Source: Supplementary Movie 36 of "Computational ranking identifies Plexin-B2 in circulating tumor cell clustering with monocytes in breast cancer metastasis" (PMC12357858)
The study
The authors ask whether the transmembrane protein Plexin-B2 (gene PLXNB2, "PB2") has a role in how breast tumour cells associate with each other and with blood cells, using cell lines, patient samples and mice.

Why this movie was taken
It belongs to a set of three (control, KO1, KO2) and shows KO2, a pool of cells given a PLXNB2 guide RNA with CRISPR/Cas9 and sorted for lack of surface PLXNB2. The line is most likely human triple-negative MDA-MB-231; the Fig. S6a legend was not available to confirm this. Green is most likely GFP in the tumour cells (Luc2-eGFP label and/or Cas9-GFP virus); it marks cells, not PLXNB2. In this assay 20,000 dissociated cells are plated per well on a non-adhesive PolyHema coating and imaged in an IncuCyte. Single panel, 8 frames, no printed clock; frame interval not known. Scale bar 300 µm; field 1.70 x 1.27 mm.

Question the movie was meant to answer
How are tumour cells lacking PLXNB2 arranged in suspension over time, compared with control cells filmed separately?

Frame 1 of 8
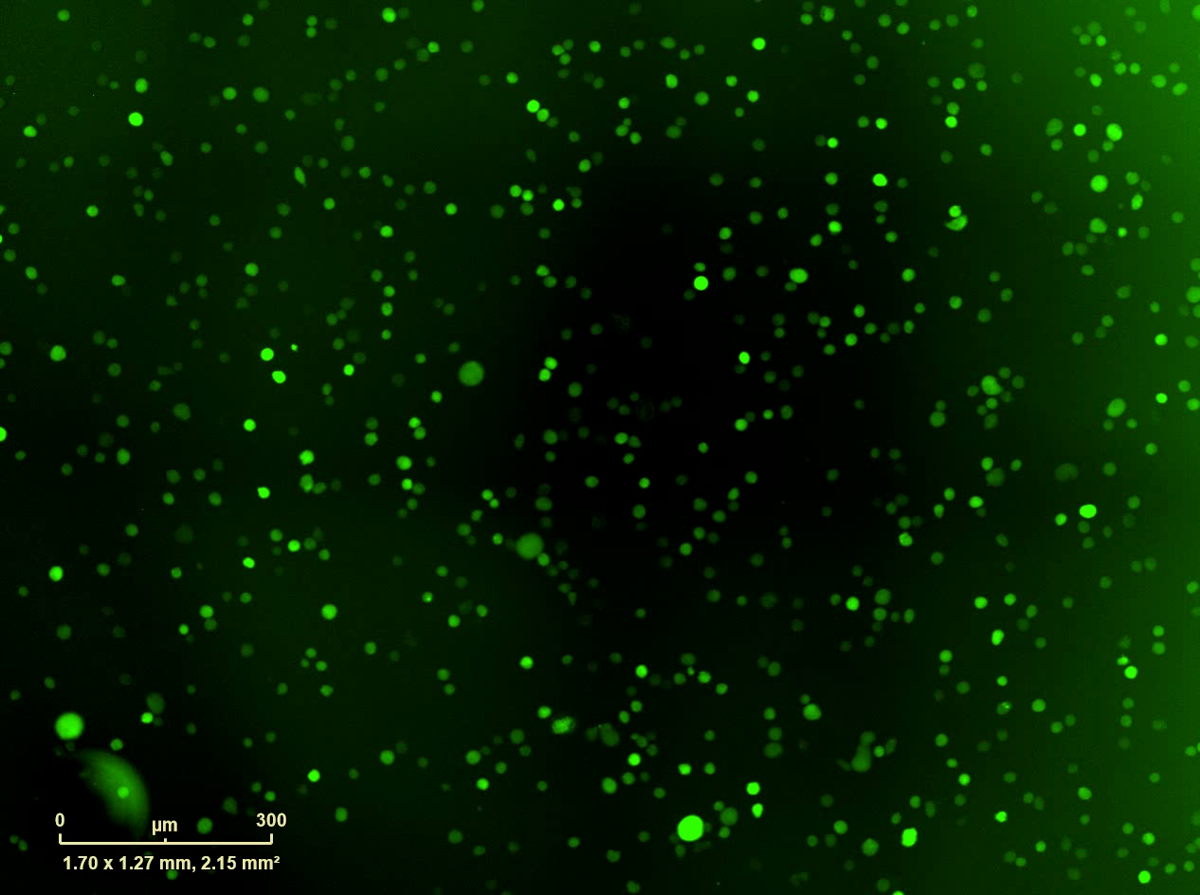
These tumour cells, probably MDA-MB-231, have been dissociated and denied a surface to grip: PolyHema blocks integrin-based attachment, so the main lasting partners left to them are one another. In such assays cells settle, drift, meet by chance or by short-range membrane activity, and stay together only if surface adhesion molecules hold and the cortical actin then lets the contact widen. MDA-MB-231 cells are known to have little E-cadherin, so their clusters depend on other proteins, such as CD44 and ICAM1. Plexin-B2, a semaphorin receptor that signals to small GTPases and the cytoskeleton, could promote contact directly or tune it from inside. This pool was sorted for its absence, so the test is how far clustering proceeds without it.

At the start the population is mostly single cells. Hundreds of rounded cells, roughly 15 µm across, lie scattered with gaps between them, as expected without spreading. Some sit in pairs or loose groups with each outline still distinct, which could be chance neighbours, incomplete dissociation or early adhesion. A few bodies about twice as wide may be large polyploid cells or small compact aggregates. GFP varies widely from cell to cell, probably through expression and focal height, and says nothing about PLXNB2.

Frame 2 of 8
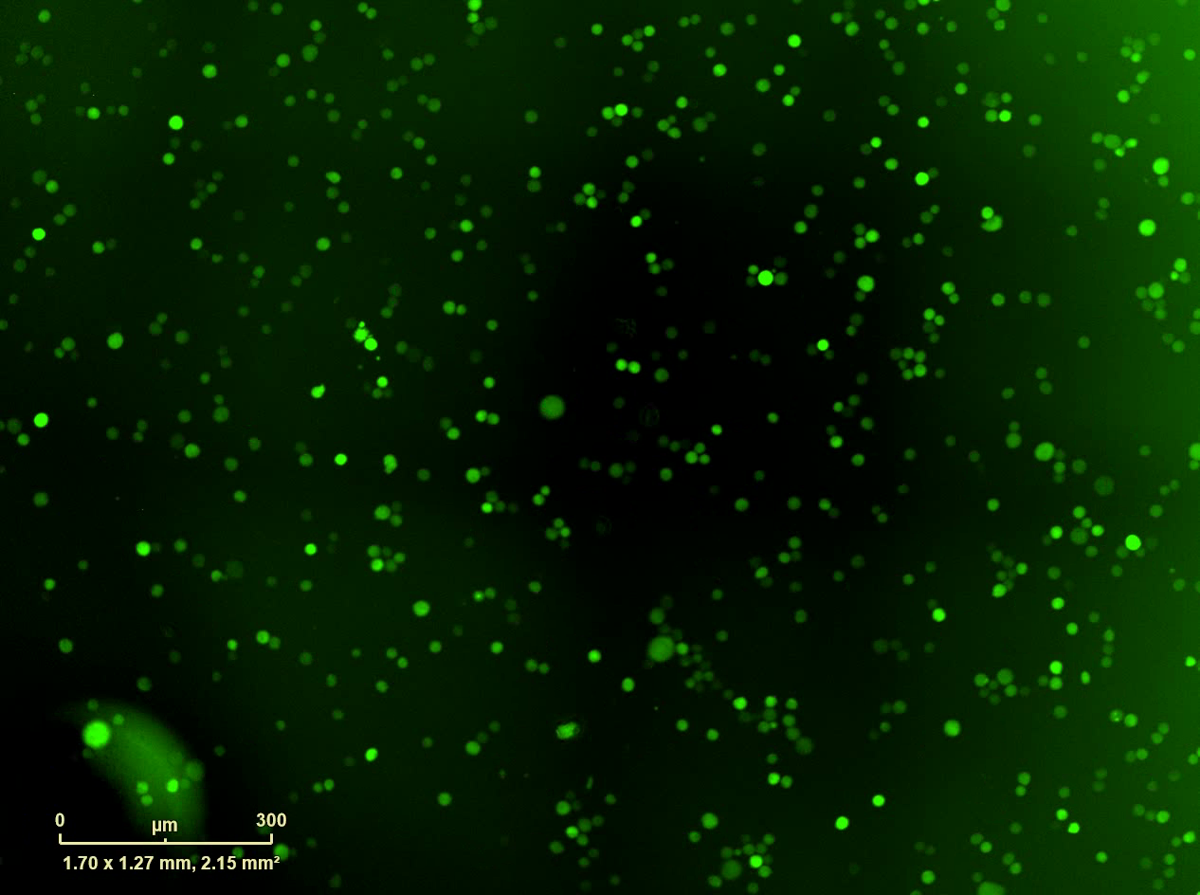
The Plexin-B2-deficient cells are beginning to gather into small loose groups, though most remain single or paired. Groups of roughly three to eight cells are now more common. One scattered set of about five, probably the same cells judging by its neighbours, has drawn in until they nearly touch. Loss of surface Plexin-B2 therefore does not prevent cells from coming together; how efficiently they do so needs the control.

The cells are also travelling mostly the same way, but by unequal distances, roughly 40 to 130 µm. A two-lobed body and some faint marks stay within about 10 µm, so this is not the stage: cells are being displaced relative to the well base and to one another. Weakly held cells carried by medium currents or rolling over the coating, rather than crawling, would fit this and would raise encounter rates.

Within groups each cell stays round and separate, with no flattened contacts or compaction. This suggests collection or weak early adhesion, without the cortical remodelling that widens junctions. Whether these contacts hold is still open.

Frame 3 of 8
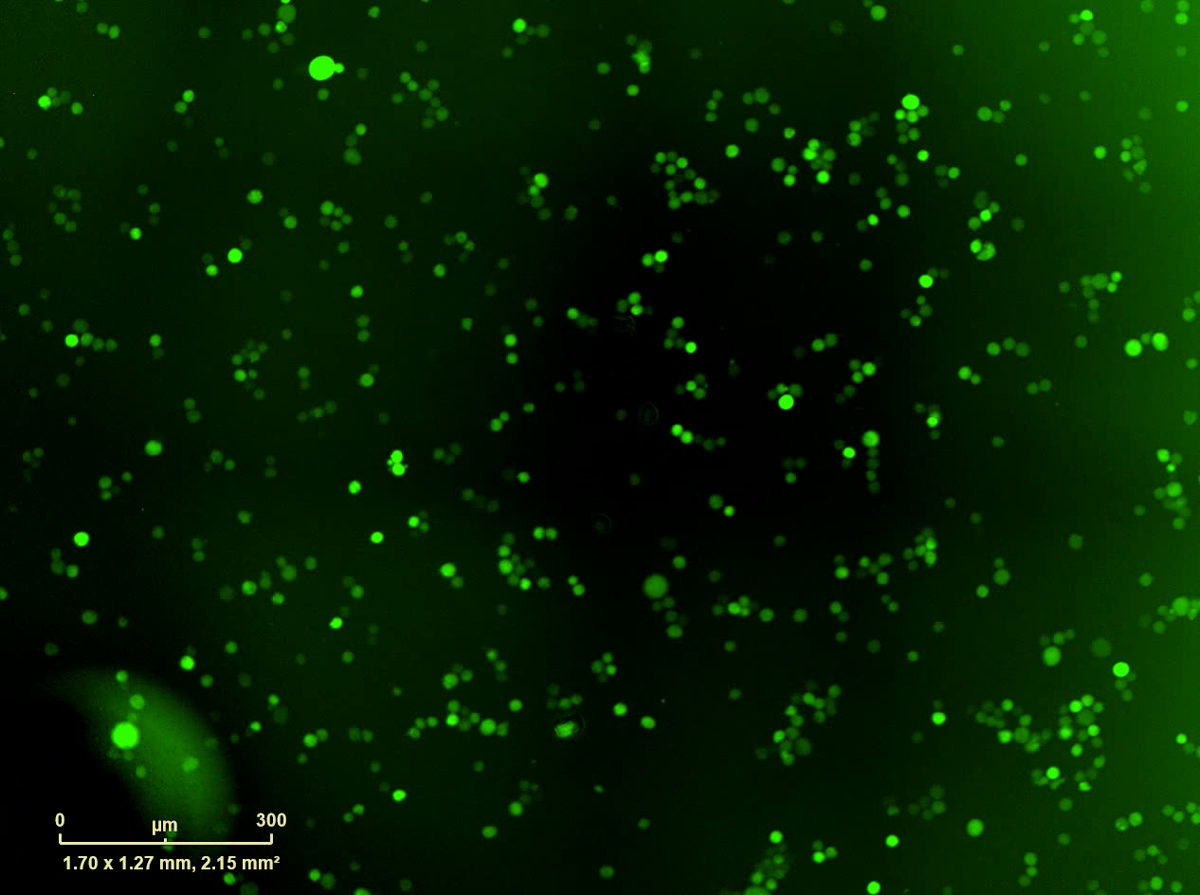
The Plexin-B2-deficient cells are now gathering into larger but still open assemblies: some groups hold about ten to twenty cells in arcs, short chains and loose sheets, leaving wider empty stretches between them. Many singles and pairs remain.

Transport seems to drive much of this. Recognisable cells have mostly moved together, many by roughly 100 to 190 µm, and the common heading has turned by most of a right angle since the previous frame; one large cell near the well-side glare moved only about 40 µm. Such unequal steps and a shared turn fit slow medium flow, or rolling over the coating, sweeping cells into one another better than a stage shift or independent crawling. With unknown frame intervals, speed cannot be judged.

The open shapes are informative. Cells that adhere weakly where they first touch make chains, whereas strong adhesion with actomyosin-driven rearrangement would round a group up. Members remain spherical with visible gaps, so gathering has progressed without compaction. Frequent drift makes it hard to follow individual groups, so lasting adhesion is not yet shown.

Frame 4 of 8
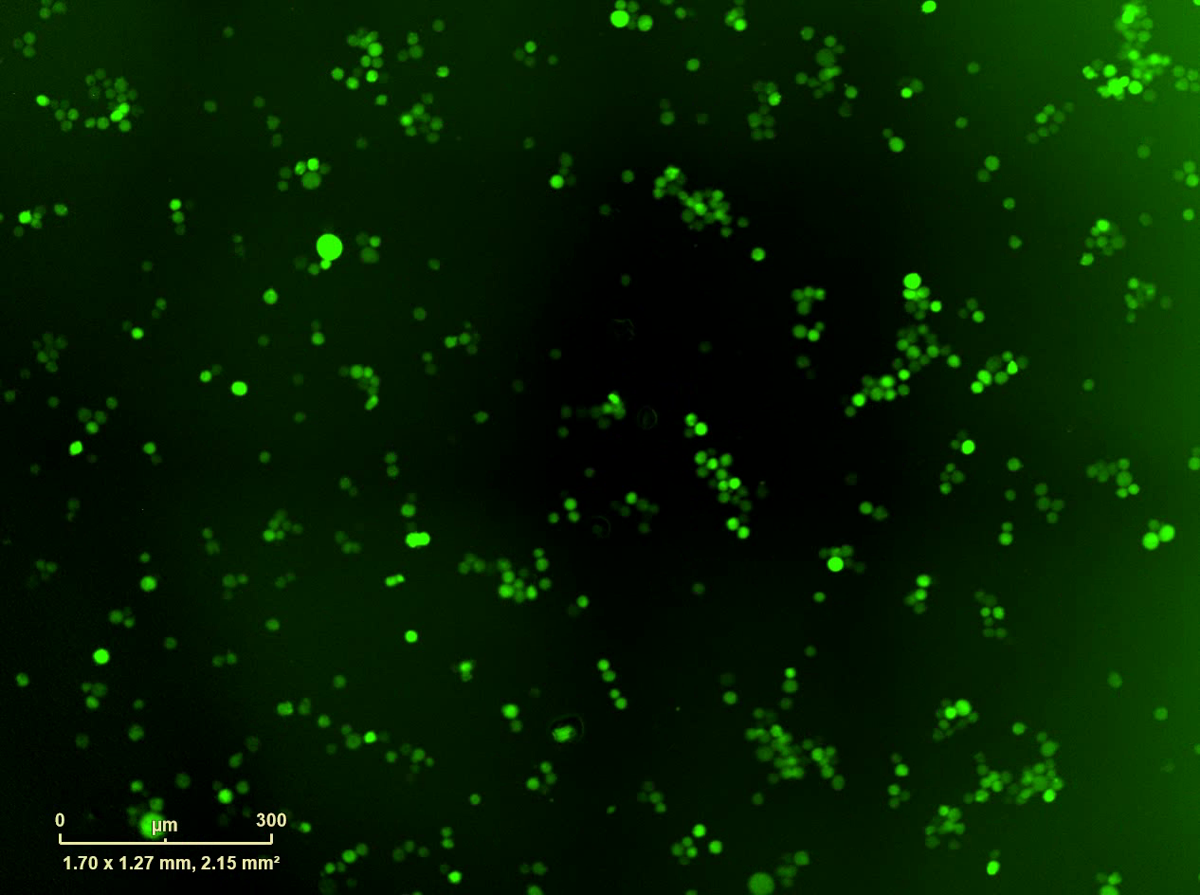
The Plexin-B2-deficient cells are now assembling into larger, tighter aggregates. Several irregular groups hold roughly 15 to 30 cells, many now touching or overlapping, and fewer cells are left alone in the wider clearings. Small groups are probably merging, as well as collecting singles.

There is now some evidence that contacts last: a bright pair seems to have turned about a quarter circle while travelling roughly 110 µm, yet stayed together, and the largest cell kept a small neighbour over about 250 µm. Shared flow alone would not readily preserve such partnerships, so some adhesion independent of surface Plexin-B2 probably holds them.

Cells moved about 110 to 270 µm in broadly one direction, again unequally, so flow still seems to supply encounters.

The groups remain elongated and knobbly, with individual spheres visible. Overlap could partly be stacking in depth, so closer packing does not yet show actomyosin-driven compaction. Whether Plexin-B2 loss slows clustering still requires the control.

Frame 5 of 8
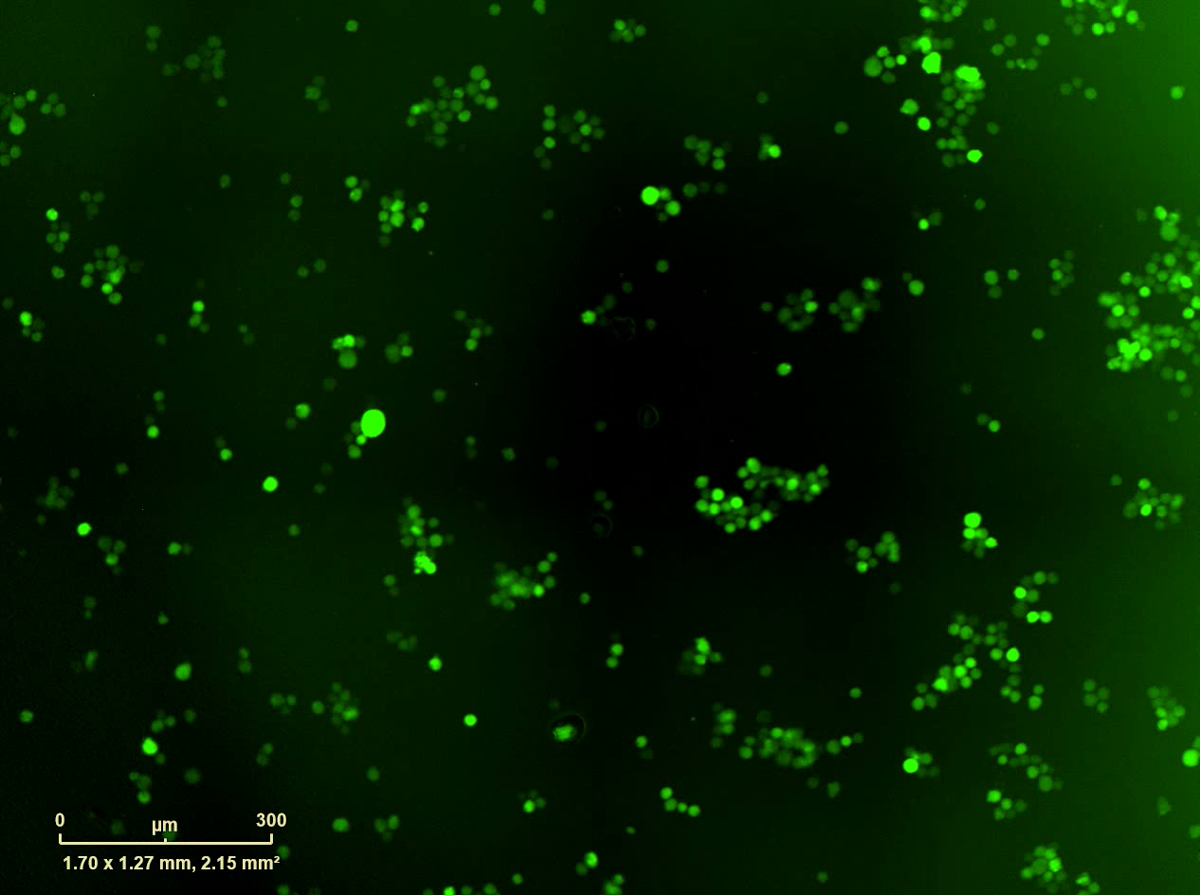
The Plexin-B2-deficient cells are now showing durable adhesion alongside weak or absent links between neighbouring groups. One cluster of about six, a large bright cell above several smaller ones, travelled roughly 350 µm with almost the same arrangement. The group just below it, previously almost touching, is now separated by tens of micrometres and has probably spread into branches. Some contacts therefore seem able to resist displacement without surface Plexin-B2, while closeness alone does not mean adhesion.

Cells moved roughly 120 to 180 µm on one side of the field and 300 to 430 µm toward the other, so uneven flow probably both brings cells together and pulls loose assemblies apart. Not everything is swept along. An elongated group near the middle of the field has probably stayed in place, and a bright pair close by has shifted only about 30 µm and now has around a dozen cells against it. These look locally held, perhaps on the coating, and rule out a stage shift as the main cause.

A curved aggregate of about 30 cells and a larger one near the well side suggest merging, although groups are also being carried in from outside the field. Their open, knobbly shapes still give no clear sign of compaction.

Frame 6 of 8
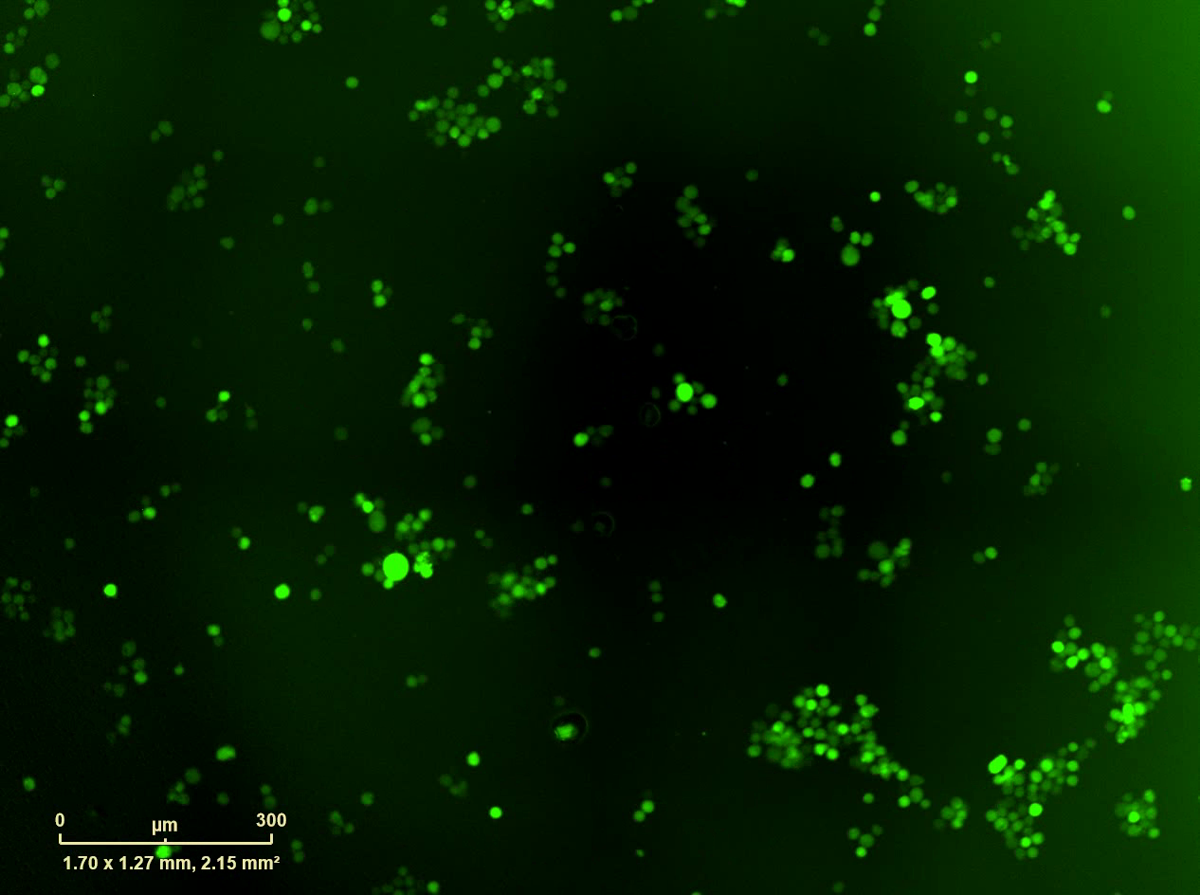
The Plexin-B2-deficient clusters now seem to grow partly by drifting cells catching on groups that are held in place. A group near the middle of the field and its elongated neighbour have barely moved, while the largest cell travelled about 200 µm and now lies against the first. The curved aggregate, carried roughly 340 µm, has probably landed on another group that stayed put, leaving an irregular assembly of perhaps 50 cells with a chain trailing from it.

Stationary groups among moving ones rule out a stage shift as the main cause and favour flow past cells that are locally anchored. They may be gripping patches where the coating is imperfect, or lodged on it. Some growth could therefore reflect substrate trapping and flow as well as cell–cell adhesion.

The merged group stays open and lobed, with individual spheres visible, so these cells join without clear compaction. Touching now does not show that the new contacts will last.

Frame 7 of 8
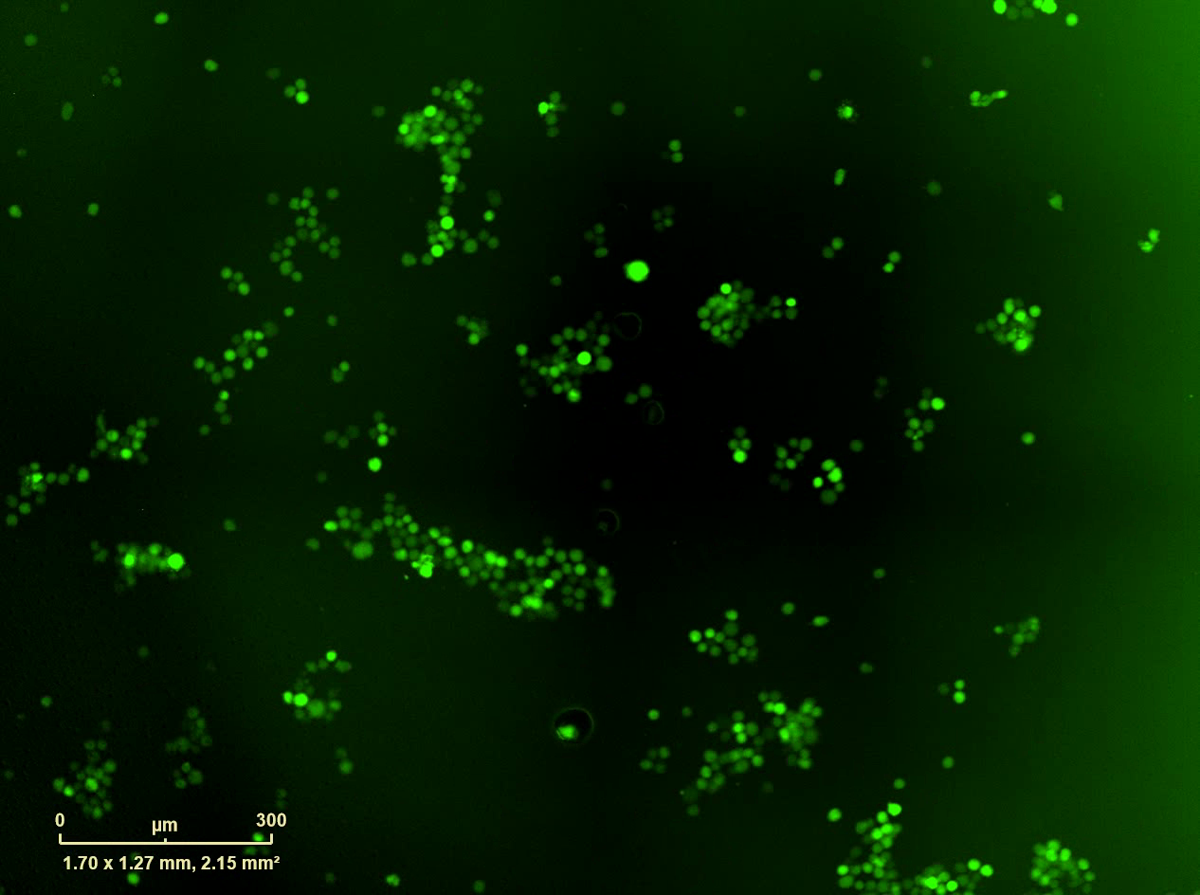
The Plexin-B2-deficient cells are now forming multicellular chains, with a continuous band about 400 µm long and perhaps 70 to 90 cells lying where the two held groups sat. A bright clump from the first group is still in place, and newly arrived cells fill the gap, so anchored cells probably act as a snag on which drifting ones collect. The largest cell no longer sits against that site, so its contact there was probably transient: capture and release are both happening.

Across much of the rest of the field, including around the earlier assembly of about 50, groups can no longer be matched to their predecessors, implying large displacement or exchange with neighbouring regions. Isolated cells are hardly fewer than before, about 60 in each frame, while groups of ten or more now hold roughly two thirds of the labelled area, up from about half. The recent gain therefore looks more like small groups joining, or larger ones drifting in, than singles being picked up.

A few groups of roughly 20 to 30 cells look rounder and denser, which may be early tightening or simply stacking. Their cells remain distinct spheres, and the band is still lobed, so strong contact expansion is not evident. Large assemblies can thus form without surface Plexin-B2; whether they are slower or looser than normal needs the control.

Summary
These tumour cells, probably MDA-MB-231, cannot spread on PolyHema, so they cluster when settling and drift bring cells together and surface adhesion keeps them there. No clock is shown, so times are frame numbers; a related MDA-MB-231 assay was imaged every 2 h (PMC8358026), but that interval is not confirmed here. At frame 1 the Plexin-B2-deficient cells were mostly rounded singles. By frame 3 they formed chains and loose groups of about ten to twenty, and by frame 4 irregular aggregates of 15 to 30. Uneven flow, whose heading turned between frames 2 and 3, probably supplied most encounters. Some partnerships survived long displacement (frames 3 to 5), whereas neighbouring groups separated in frame 5. From frame 5 some groups stayed put, and at frame 6 they appeared to catch drifting cells, with an assembly of perhaps 50 at one. By frame 7 a band about 400 µm long, with perhaps 70 to 90 cells, occupied another such site. Groups of ten or more rose from about 3% of the labelled cell area at frame 1 to about 69% at frame 7. The cells remained distinct spheres, so collection and adhesion advanced much further than contact expansion or compaction. Frame 8 repeats frame 7 and adds no time point.

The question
The cells lacking surface Plexin-B2 moved from scattered singles (frame 1), through small open groups (frames 2 and 3), to aggregates, chains and a band of tens of cells (frames 4 to 7), with some singles and pairs remaining. Surface Plexin-B2 is therefore not strictly required for aggregation.

The control of this set (Supplementary Movie 34), measured the same way, looks similar through frame 6: groups of ten or more hold 46% of the cell area, against 52% here. At frame 7 it differs, with 82% against 69% and a largest sheet of roughly 185 cells against 81, and it has one further frame in which a sheet reaches about 300. That fits smaller clusters without Plexin-B2, but the labelled area in the control field also jumped by over a third between frames 6 and 7, so large sheets drifted in. The control sheets are open and made of distinct spheres too, so lack of compaction here cannot be put down to the knockout. The other knockout (Supplementary Movie 35) loses focus from frame 4 and cannot be counted. One drifting field per line shows a difference in late cluster size but does not establish its cause; replicate wells would.

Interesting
1. Some bodies stay put while others flow past: a two-lobed body from frame 1, and whole groups from frame 5. They may grip coating defects and seed clusters. Around the two-lobed body a ring enlarges, from about 48 µm wide at frame 4 to 58 µm at frame 7, perhaps a blister in the coating or a trapped bubble. The control also has a group that stays put, so retention need not depend on Plexin-B2 loss. I am fairly sure of the retention, but not its cause. Phase imaging, gentle rocking and a second non-adhesive coating would test this.

2. A few cells are 35 to 40 µm wide, more than twice the usual diameter of about 14 µm, and one kept a small neighbour over about 250 µm. They could be polyploid giant cells or tightly fused aggregates; I am unsure which. Similar large bodies appear in the control, so they are not special to the knockout. Nuclear and membrane dyes, with DNA content, would tell.

3. Most clusters stay open, but a few at frame 7 look rounder and denser. This may reflect mixed genotypes or adhesion levels in the knockout pool, cluster age, or stacking; confidence is low. Size need not track cohesion: human embryonic stem cells lacking Plexin-B2 made larger, irregular aggregates that broke up more easily (PMC8517024). Gentle pipetting to test cohesion, confocal imaging, clonal knockouts, staining for CD44 and ICAM1, and Plexin-B2 re-expression would separate these.

